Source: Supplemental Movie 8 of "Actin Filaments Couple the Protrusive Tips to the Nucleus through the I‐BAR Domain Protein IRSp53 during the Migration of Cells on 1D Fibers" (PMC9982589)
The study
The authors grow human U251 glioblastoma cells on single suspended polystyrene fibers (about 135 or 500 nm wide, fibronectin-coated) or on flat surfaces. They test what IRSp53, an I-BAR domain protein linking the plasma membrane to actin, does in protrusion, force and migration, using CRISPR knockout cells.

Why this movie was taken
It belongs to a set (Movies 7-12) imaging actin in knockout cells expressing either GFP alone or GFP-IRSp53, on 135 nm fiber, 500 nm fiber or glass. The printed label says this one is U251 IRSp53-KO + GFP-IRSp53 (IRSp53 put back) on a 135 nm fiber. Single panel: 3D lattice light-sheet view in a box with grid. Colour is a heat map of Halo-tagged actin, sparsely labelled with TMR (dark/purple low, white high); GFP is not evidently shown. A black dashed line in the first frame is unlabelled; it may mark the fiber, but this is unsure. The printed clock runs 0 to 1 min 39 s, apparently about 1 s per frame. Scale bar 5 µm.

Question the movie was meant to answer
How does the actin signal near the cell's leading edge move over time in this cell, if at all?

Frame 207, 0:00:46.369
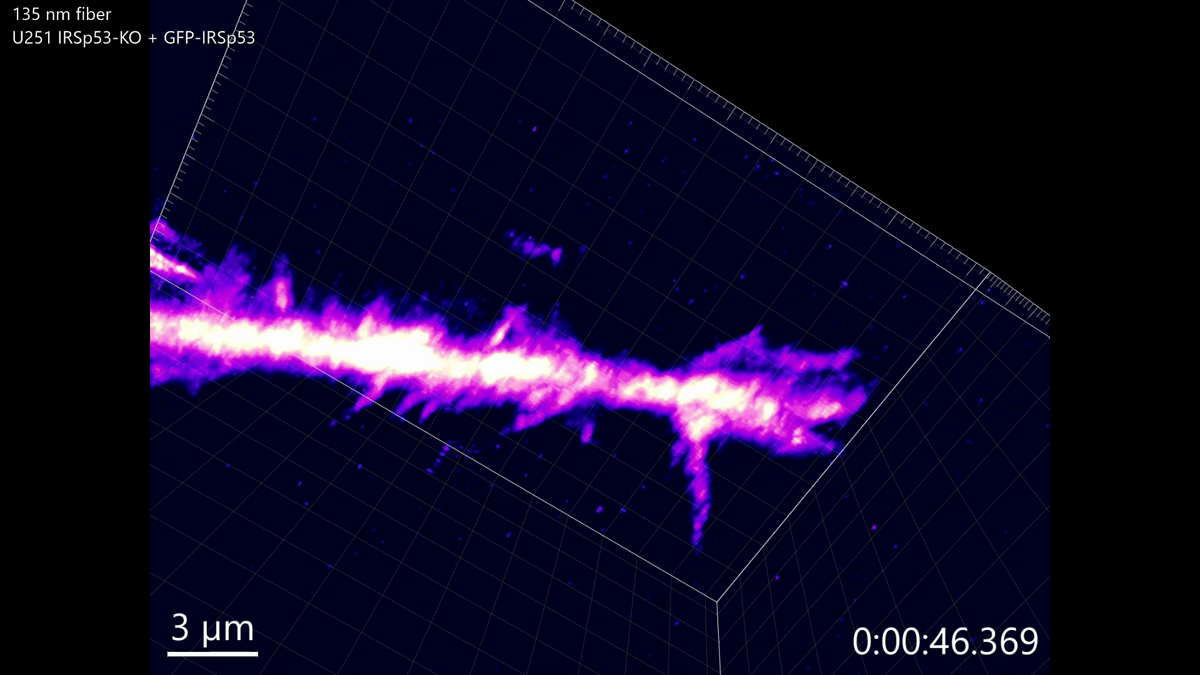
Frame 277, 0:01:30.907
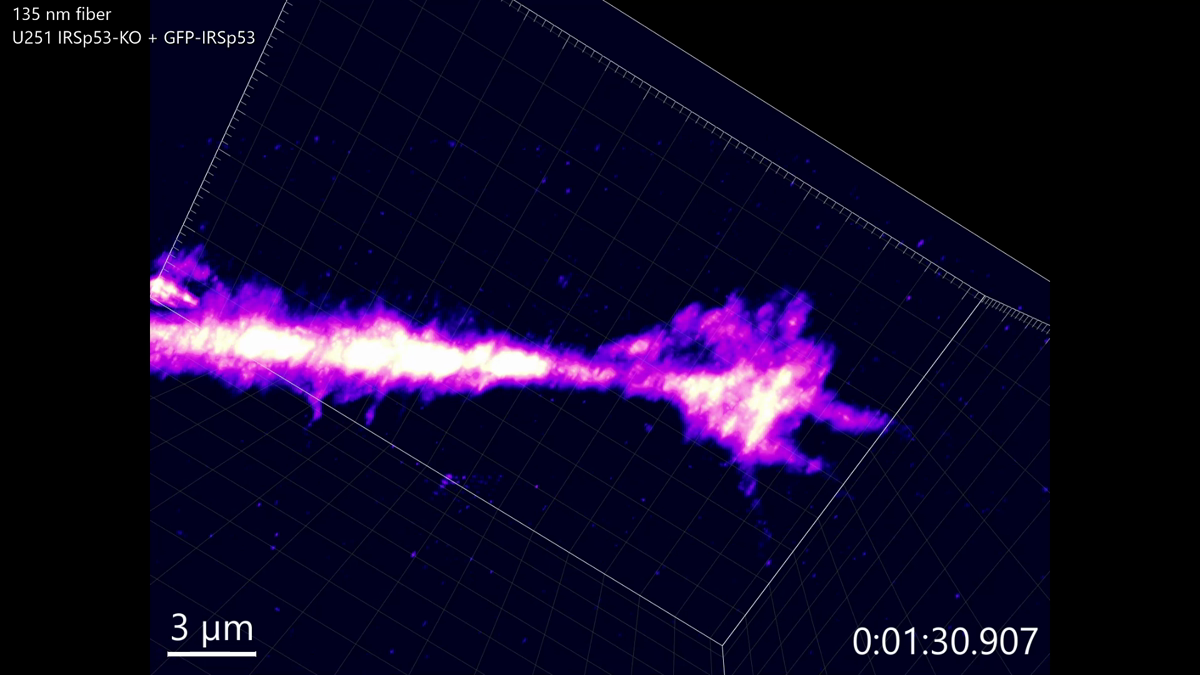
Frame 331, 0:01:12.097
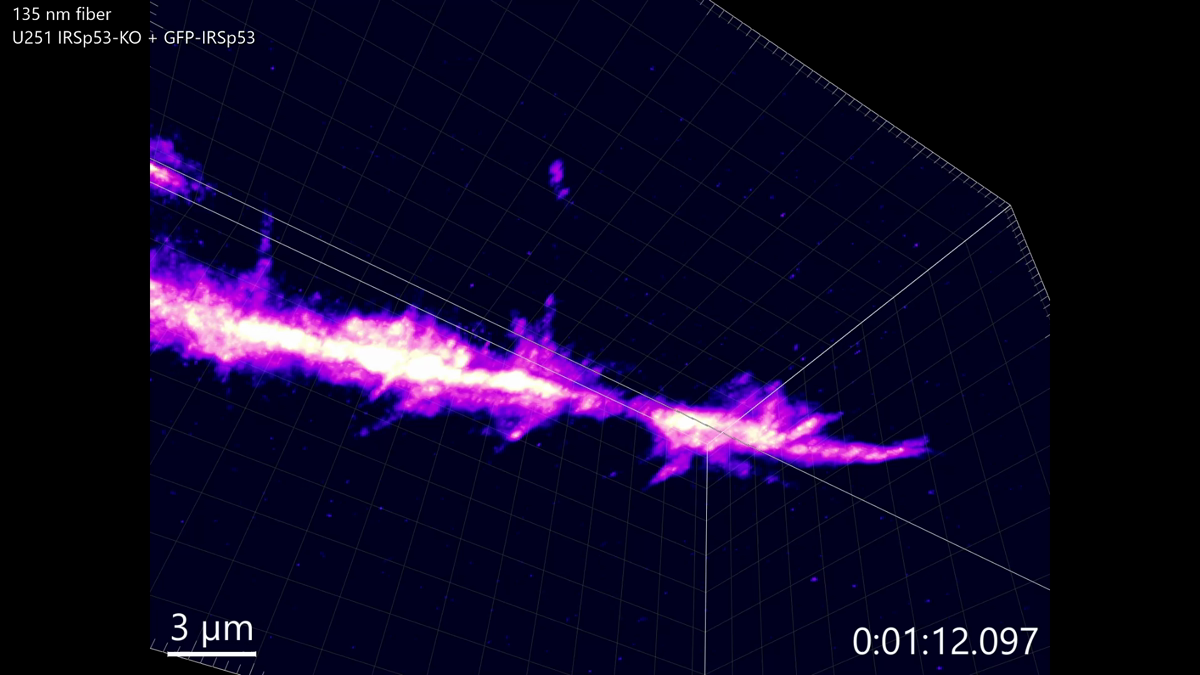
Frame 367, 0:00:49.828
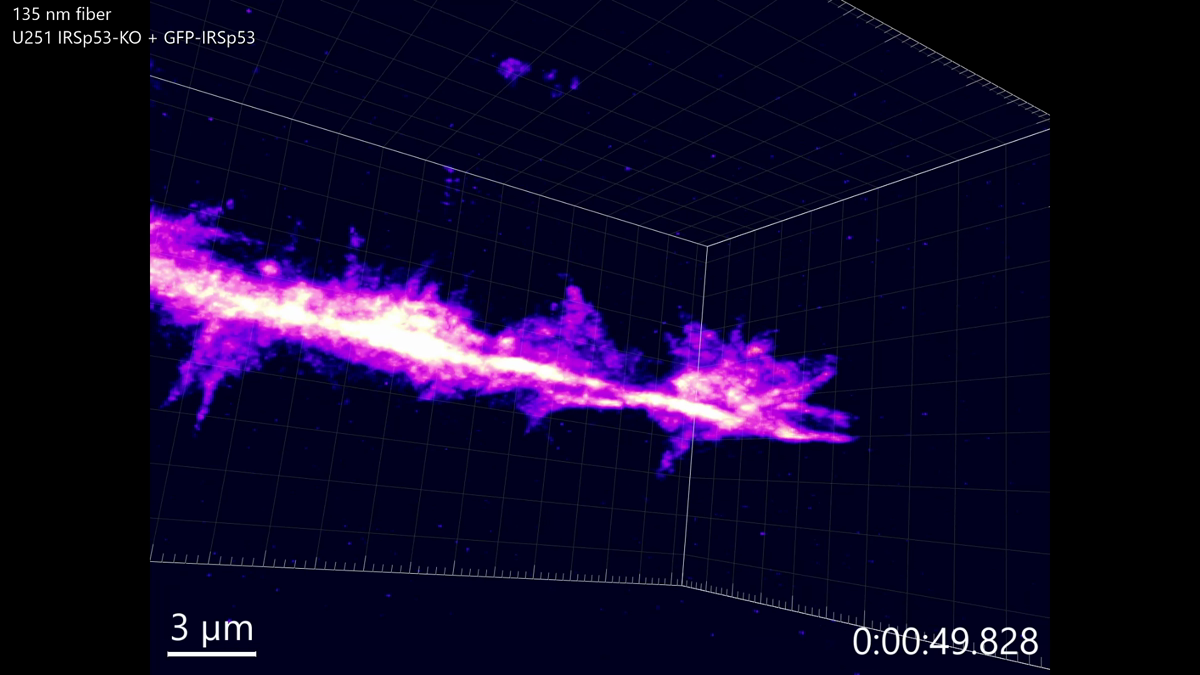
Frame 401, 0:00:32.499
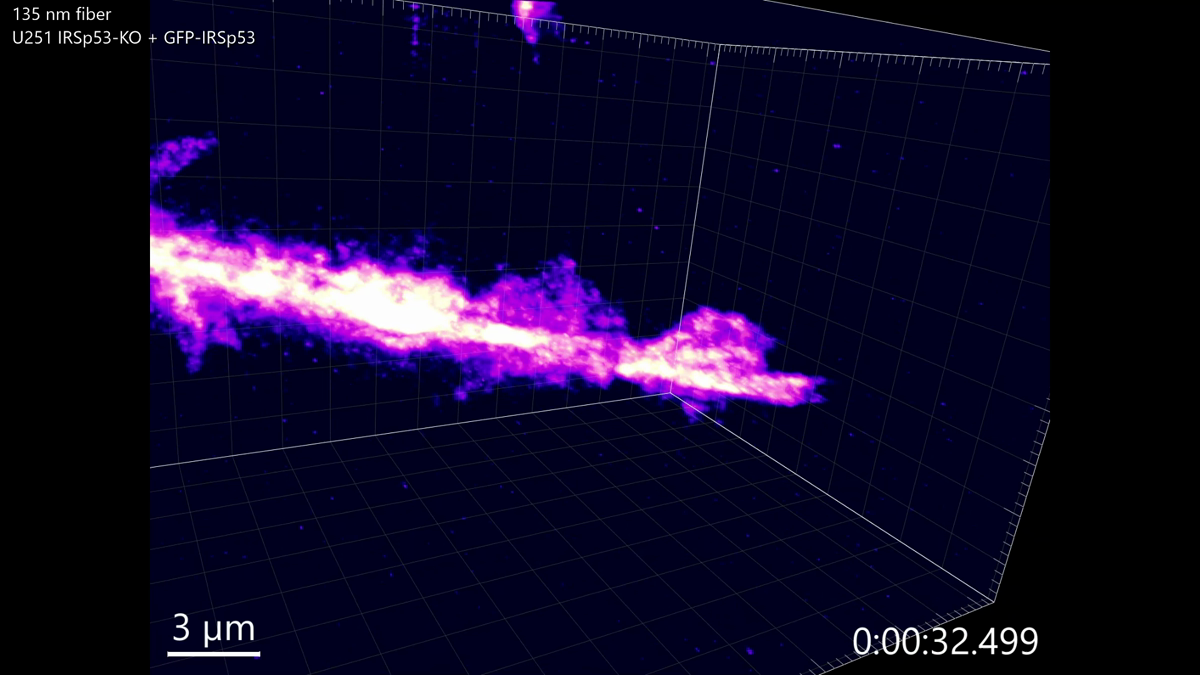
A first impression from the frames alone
A nearly actin-free neck opens between two domains that move differently: the trunk's front drifts rearward while the fan's base stays put. Seen: at 46 s the axis is continuously actin-rich. By 65-78 s a narrow neck has lost most of its signal, then partly refills, and it is still thin in the matched 0 s/99 s views. While the view is steady, fine actin at the trunk's front shifts rearward at roughly 30 nm/s, but the fan's base holds position. Reverse and forward replays from other angles repeat the thinning and the direction. Known: retrograde flow is usually pictured as a continuous stream from leading edge to rear. Inference: the neck is a divergence zone in which trunk contraction or flow pulls against a front anchored to the fiber. It may be a weak point at which the tip becomes mechanically uncoupled, or a place where the network is locally severed. It could also simply be cytoplasm draining from a thin segment.

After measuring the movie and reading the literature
A thin neck forms behind the fan-shaped tip
In one brain-tumour cell on a hair-thin fiber, once, the stretch just behind the fan-shaped tip narrowed to less than half its width and lost much of its actin signal within about 30 seconds, then partly recovered; whether the two sides were being pulled apart could not be shown.

The test that this finding most needs came out unsupportive: the two sides of the neck could not be shown to move differently. What remains is a real thinning, seen once in one cell.

A tumour cell's protrusion grows along a 135 nm fiber and ends in a fan of ruffles. Between 40 and 75 s the stretch behind the fan narrows from 1.5 to about 0.6 µm and its core falls from pink to purple on the heat map; by 85-97 s it is about 1 µm wide and partly refilled. The movie replays the same recording from other angles, and the trough falls at 73-79 s in all three passes with similar depth. It is therefore neither a trick of one projection nor bleaching, but the replays are not independent repeats.

The neck is not nearly actin-free. At its dimmest it lies well above background and actin crosses it in the views examined; a bright strand spans it at 99 s.

The different motion is not established. A correlation method that recovered an imposed shift gave trunk-flank drifts of 3-13 nm/s rearward, 19 with a spread of 20 at the trunk front, and 2-6 forward at the fan, within error. Core texture reads rearward on the fan side too, 9-34 nm/s, which speaks against a still fan base. The bright edges on either side do part, but dimming between them would look the same. The view tilts slowly, and images 3.2 s apart are too sparse for the roughly 1 µm/s flow the paper reports, so divergence is not excluded either.

The simplest reading, untested as to cause, is that the shaft thins behind a swelling, swinging tip. Flank ruffles withdraw as the fan spreads; the paper documents coiling cycles of tens of seconds, and a related model has the tube stretched thinner during coiling. Against it, the core stays dim after the width has mostly recovered, so some loss of actin itself may be involved. No membrane marker separates the two.

None of three other actin fiber movies shows so strong a neck; with one cell each this says nothing about IRSp53. The passages read, Fig 8 and the supplement text do not describe it, and the Fig 8 kymograph line avoids it. Pulling between actin-rich domains on a thin shaft is known in neurites. This is a modest new case; raw 1 s volumes with a membrane marker would settle it.

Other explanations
1. Divergence zone: trunk pulled rearward from an anchored fan (about 17%). FOR: bright core edges part by about 1.7 and 1 µm; flank velocities change sign near the neck (-19 to +6 nm/s). AGAINST: that difference is within error; core texture moves rearward on the fan side too (-9 to -34 nm/s); edges are intensity thresholds; no adhesion or myosin marker.
2. Local loss of actin at constant shaft width (about 15%). FOR: brightness stays low after width recovers. AGAINST: a strand always crosses; width and brightness bottom out together.
3. Display or projection artefact (about 5%). AGAINST: similar trough at the same clock time in three views, neighbours saturated. Still relevant to the drift claim, since the camera tilts.
4. Severing or mechanical uncoupling of the tip (under 5%): not tested; a continuous strand argues against severing.

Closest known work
Nearest opened: PMC10497540 (passages). Light-sheet GFP-actin and a model of protrusion tips coiling on fibers; the model describes the tubular part stretched thinner while coiling. Same: fan-like edge on a suspended fiber, thinning tube (in the model). Differs: C2C12 cells; no actin-dim neck time course in the passages read. What is left as new: one measured example of about 30 s thinning and dimming with partial recovery.
PMC5741660 (passages): growth-cone-like actin waves pull the growth cone back, dependent on myosin II. Same: two actin-rich domains on a thin shaft. Differs: neurons, minutes to hours. It cites growth cone neck work (PMC2548298, not opened; a lead only).
PMC7374753 (passages): actin ruffles spiral round and along fibers at 6.58 µm/min (about 110 nm/s), near the by-eye flank withdrawal here (about 100 nm/s); no neck in the passages read.
PMC2535565 (abstract only; keyword read returned nothing): fast lamellipodium and slow lamellum flow zones on flat substrate; no gap.
PMC9982589 (source, passages): apparently the same cell, no neck.

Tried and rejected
Whole-frame grid registration failed (correlations 0.38-0.92, erratic shifts), so box edges were tracked. Full-strip correlation read near zero at most sites (0 to -2 px, with unreliable values at the tip), biased by the saturated outline; flank-only and core-only versions followed, which had no separate positive control. Counting replays as repeats was rejected. One outlier of the automatic neck finder (frame 508, width 90) was ignored. The same measure across movies is rough, as scales and views differ: Movie 7 gave minima of 457-673 and widths of 52-88 px, Movie 10 never fell below 557, Movie 9 gave 427-523 near its thin tip, not between two bodies.

